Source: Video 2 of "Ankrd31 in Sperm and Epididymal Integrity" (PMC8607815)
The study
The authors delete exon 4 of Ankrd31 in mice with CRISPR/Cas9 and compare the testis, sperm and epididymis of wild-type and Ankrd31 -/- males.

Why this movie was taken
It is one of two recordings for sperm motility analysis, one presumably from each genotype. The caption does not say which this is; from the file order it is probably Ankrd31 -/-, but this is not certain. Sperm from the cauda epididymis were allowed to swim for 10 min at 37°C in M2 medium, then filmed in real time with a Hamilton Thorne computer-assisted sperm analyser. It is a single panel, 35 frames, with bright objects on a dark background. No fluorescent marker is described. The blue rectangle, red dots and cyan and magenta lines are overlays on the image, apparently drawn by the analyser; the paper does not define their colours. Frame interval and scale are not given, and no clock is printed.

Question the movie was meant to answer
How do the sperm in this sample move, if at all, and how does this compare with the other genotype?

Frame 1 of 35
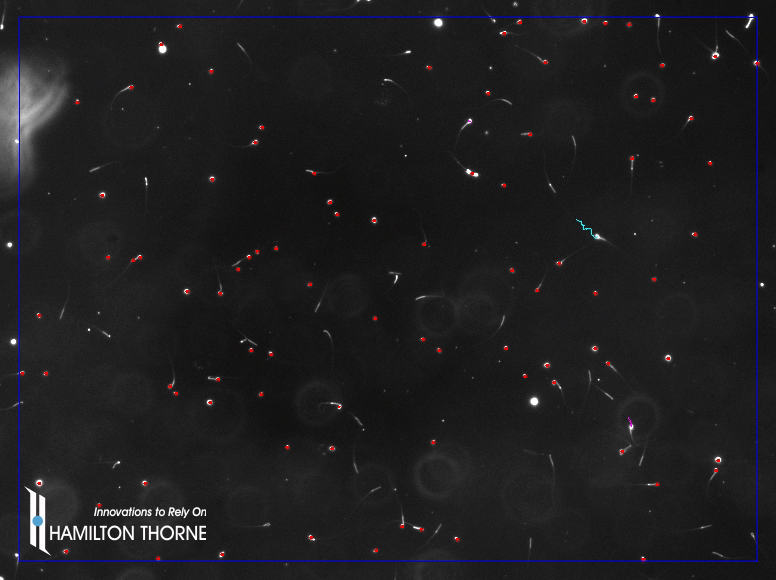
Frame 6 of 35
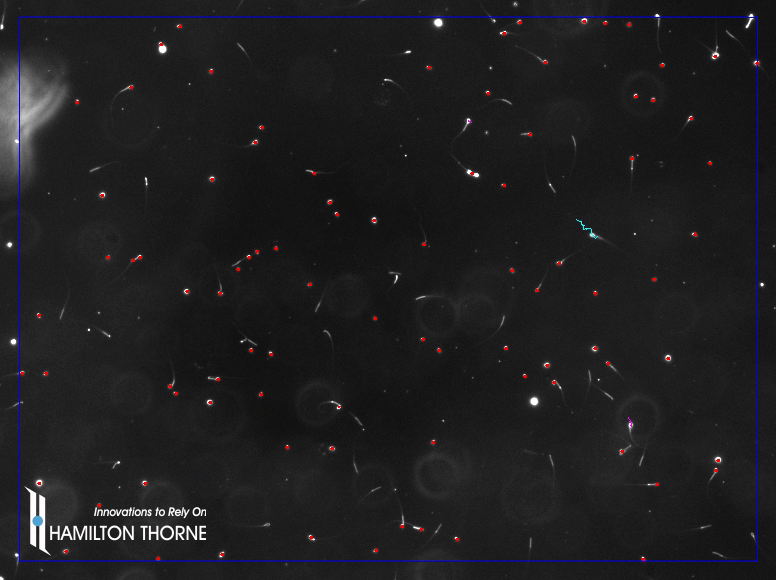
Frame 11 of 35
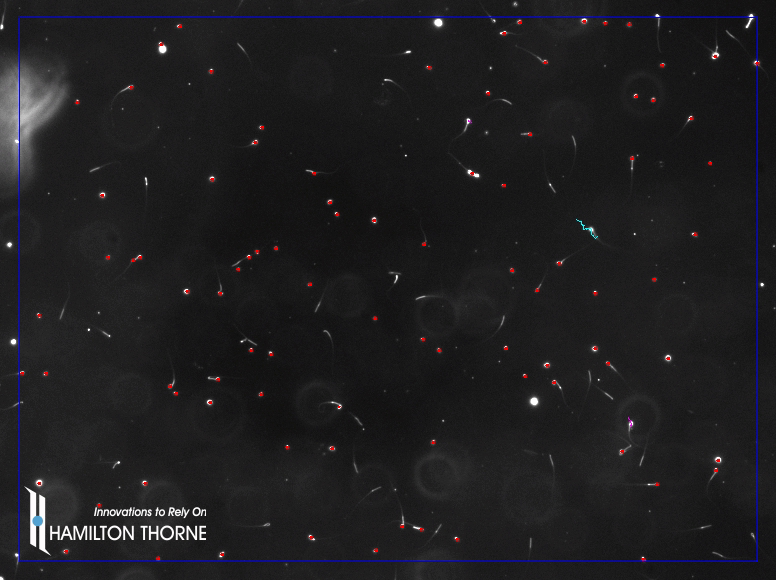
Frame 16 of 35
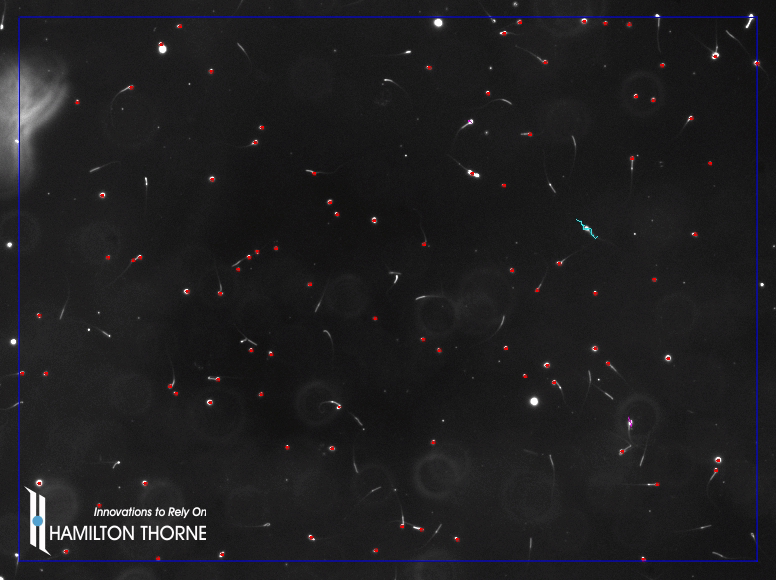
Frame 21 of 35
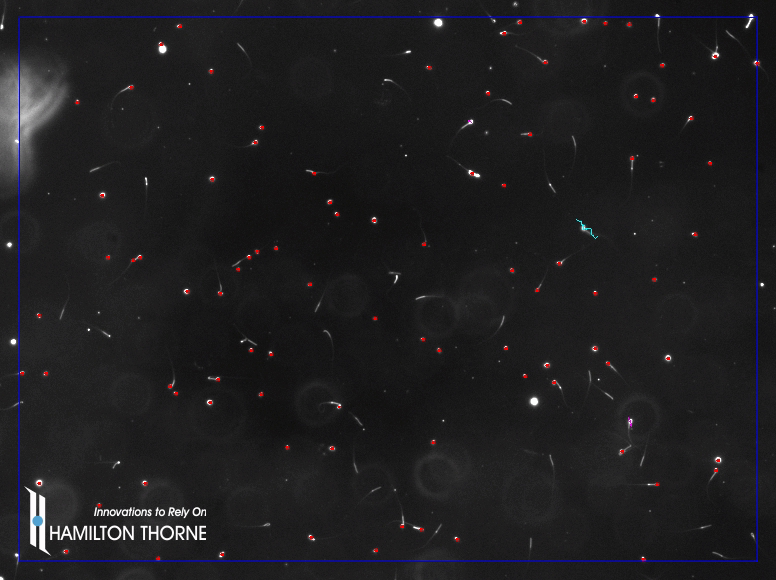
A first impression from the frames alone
Headless flagella and tailless bodies occur side by side, suggesting a fragile head-tail junction. Seen: flagella with a bright, blunt midpiece and no head lie among many compact tailless bodies from the first frame, so separation preceded the recording. The earlier comparison found only a few headless tails in the study's other recording. Known: defects of the head-tail coupling apparatus produce separated heads and tails. Inference: if this is Ankrd31 -/-, the few sperm completing spermatogenesis may also have a weak neck, which a purely meiotic role for ANKRD31 would not directly predict. Breakage of dead sperm during storage or preparation is the main alternative.

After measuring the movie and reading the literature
Half the tailed sperm here lack heads
In one nearly motionless sperm recording, probably from an Ankrd31-deficient mouse, 34 of 66 visible sperm tails have no head (22 of 66 by a strict measure), against about 7 of 127 in the companion recording; the cause is untested, and breakage of old or dead sperm explains it at least as well as a neck defect.

What cannot be tested comes first: why the heads are missing. There is one field per sample, no genotype label, and no viability, DNA or neck stain. The comparison is between two recordings, not two genotypes.

What is seen: in Supplementary Video 2, 34 of 66 marked flagella end in a bare midpiece. With analyser dots excluded, headless tips are dimmer and smaller than headed ones, but the classes overlap: a strict cut keeps 22 of the 34 and also passes 4 of 32 headed sperm, so some edge-on heads may be missed. Separation is complete before frame 1, and 33 of 34 headless tails are static, while swimming cells register clearly. Video 1 has about 7 headless tails against roughly 120 headed sperm; the contrast survives a strict and a pessimistic recount. Its sparse, still sperm make Video 2 very probably the mutant (Fig 4).

The second half of the observation is weaker. Video 2 has 53 loose bodies, and Video 1 has 30. Bodies exceed headless tails by 19 and 23, vary in size, and are no nearer to headless tips than chance: 1 of 34 within 20 px, against 5 expected. So nothing shows heads and tails parting on the slide, and some bodies are probably round cells or debris; Fig 5D shows round cells in the mutant cauda. Others may be heads: Fig 4F shows six without visible tails, though stain and contrast could cause that.

A fragile neck is possible but not shown. Wild-type mouse necks break on ageing or sonication and give immotile tails, and in men the headless fraction climbs as count falls. Sun5-null mice, with a true neck defect, keep normal counts, almost no intact sperm and motile headless tails. Here 32 of 66 tails keep something at the tip. I favour breakage of dead or degenerating sperm (about 60%), then faulty spermiogenesis and handling (about 15% each), and a specific ANKRD31 neck role (about 5%). Against my choice, static sperm in Video 1 mostly keep their heads.

The paper reports few, immotile, head-abnormal sperm, but I found no headless or tailless class in the text passages read or in Fig 4B. Fig 4D shows mutant heads attached. Another Ankrd31 null had no epididymal sperm. What is new is only this count.

The analyser placed more static dots on loose bodies (53) than on marked headed sperm (24) in this field. Whether these entered the motility denominator is not stated. Blinded counts in cauda sections and fresh releases from several males per genotype would decide.

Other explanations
1. Generally faulty spermiogenesis giving weak necks (about 15%). For: about 64% abnormal heads, raised aniline blue and CMA3 (Fig 4), misoriented elongated spermatids (Fig 2H). Against: abnormal flagellum not significantly raised (p=0.15), Fig 4D sperm keep heads, no neck images.
2. Specific ANKRD31 role at the neck (about 5%). For: contrast between two fields. Against: the paper's pulldown tested epididymal junction proteins, not neck proteins (Fig 6M); 32 of 66 tails keep heads here, whereas Sun5-null leaves 0.7% intact at normal count with 60% motility. Sun5 headless tails move; these do not, a weak test because intact sperm here are also mostly still.
3. Handling difference between samples (about 15%). For: one field each. Against: no direct evidence; not testable here. Lack of pairing fits earlier mixing of broken sperm, so it does not exclude this.
4. Edge-on or dim heads missed (about 5% as the whole explanation). For: 12 of 34 fail and 4 of 32 headed pass the strict cut. Against: strict count still leaves 22; in Video 1, brighter overall, heads are evident.
Separate question, not a cause: are the loose bodies heads? Partly doubtful. Bodies exceed headless tails in both films (53 against 34; 30 against 7; excess 19 and 23), sizes are mixed but with the same median (22 px) in both, they are not near the headless tips, and Fig 5D shows round cells in the lumen. For heads: Fig 4F shows six mutant heads without visible tails.

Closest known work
Nearest opened: PMC9413908 (human semen). Same: headless tails rise as sperm count and quality fall. Differs: ejaculate, no gene. 
PMC6776547 (opened): Odf2+/- mice, and wild-type head-neck separation on ageing or sonication. Same: loose heads and tails. Differs: 99.7% abnormal, breakage at neck-midpiece, separated tails motile.
PMC5634783 (opened): Sun5-null, 0.7% intact against 92.4% in wild type. Same: headless flagella. Differs: normal count, nearly complete loss, 60% motile.
PMC10168363 (opened, preprint): no epididymal sperm in its Ankrd31-/- mice, so the question could not arise there. 
Not opened, abstracts only: PMC8363609, PMC9499666, PMC2763286, PMC11736427 (neck mutants), PMC10666023 (published version of the preprint).
Left as new: only a descriptive count in one recording, probably Ankrd31-/-; I found no paper reporting headless sperm in Ankrd31 mutants.

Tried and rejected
Length-based segmentation separated headed from headless sperm poorly and included overlay tracks. The first tip measure counted red dots as signal and was replaced; one run failed on an over-wide overlay mask. Pairing of loose bodies with headless tips was tested and came out negative, which counts against local breakage. Body size did not identify heads, because dots cover the centres. Midpiece brightness did not help: headless 95 and headed 76 median in Video 2, with wide overlap, while six Video 1 headless tails read 119-232, so the films differ in brightness and absolute cuts do not transfer. Motion of headless tails was sought and not found, with movers as positive control. Searches on analyser miscounting gave nothing decisive.

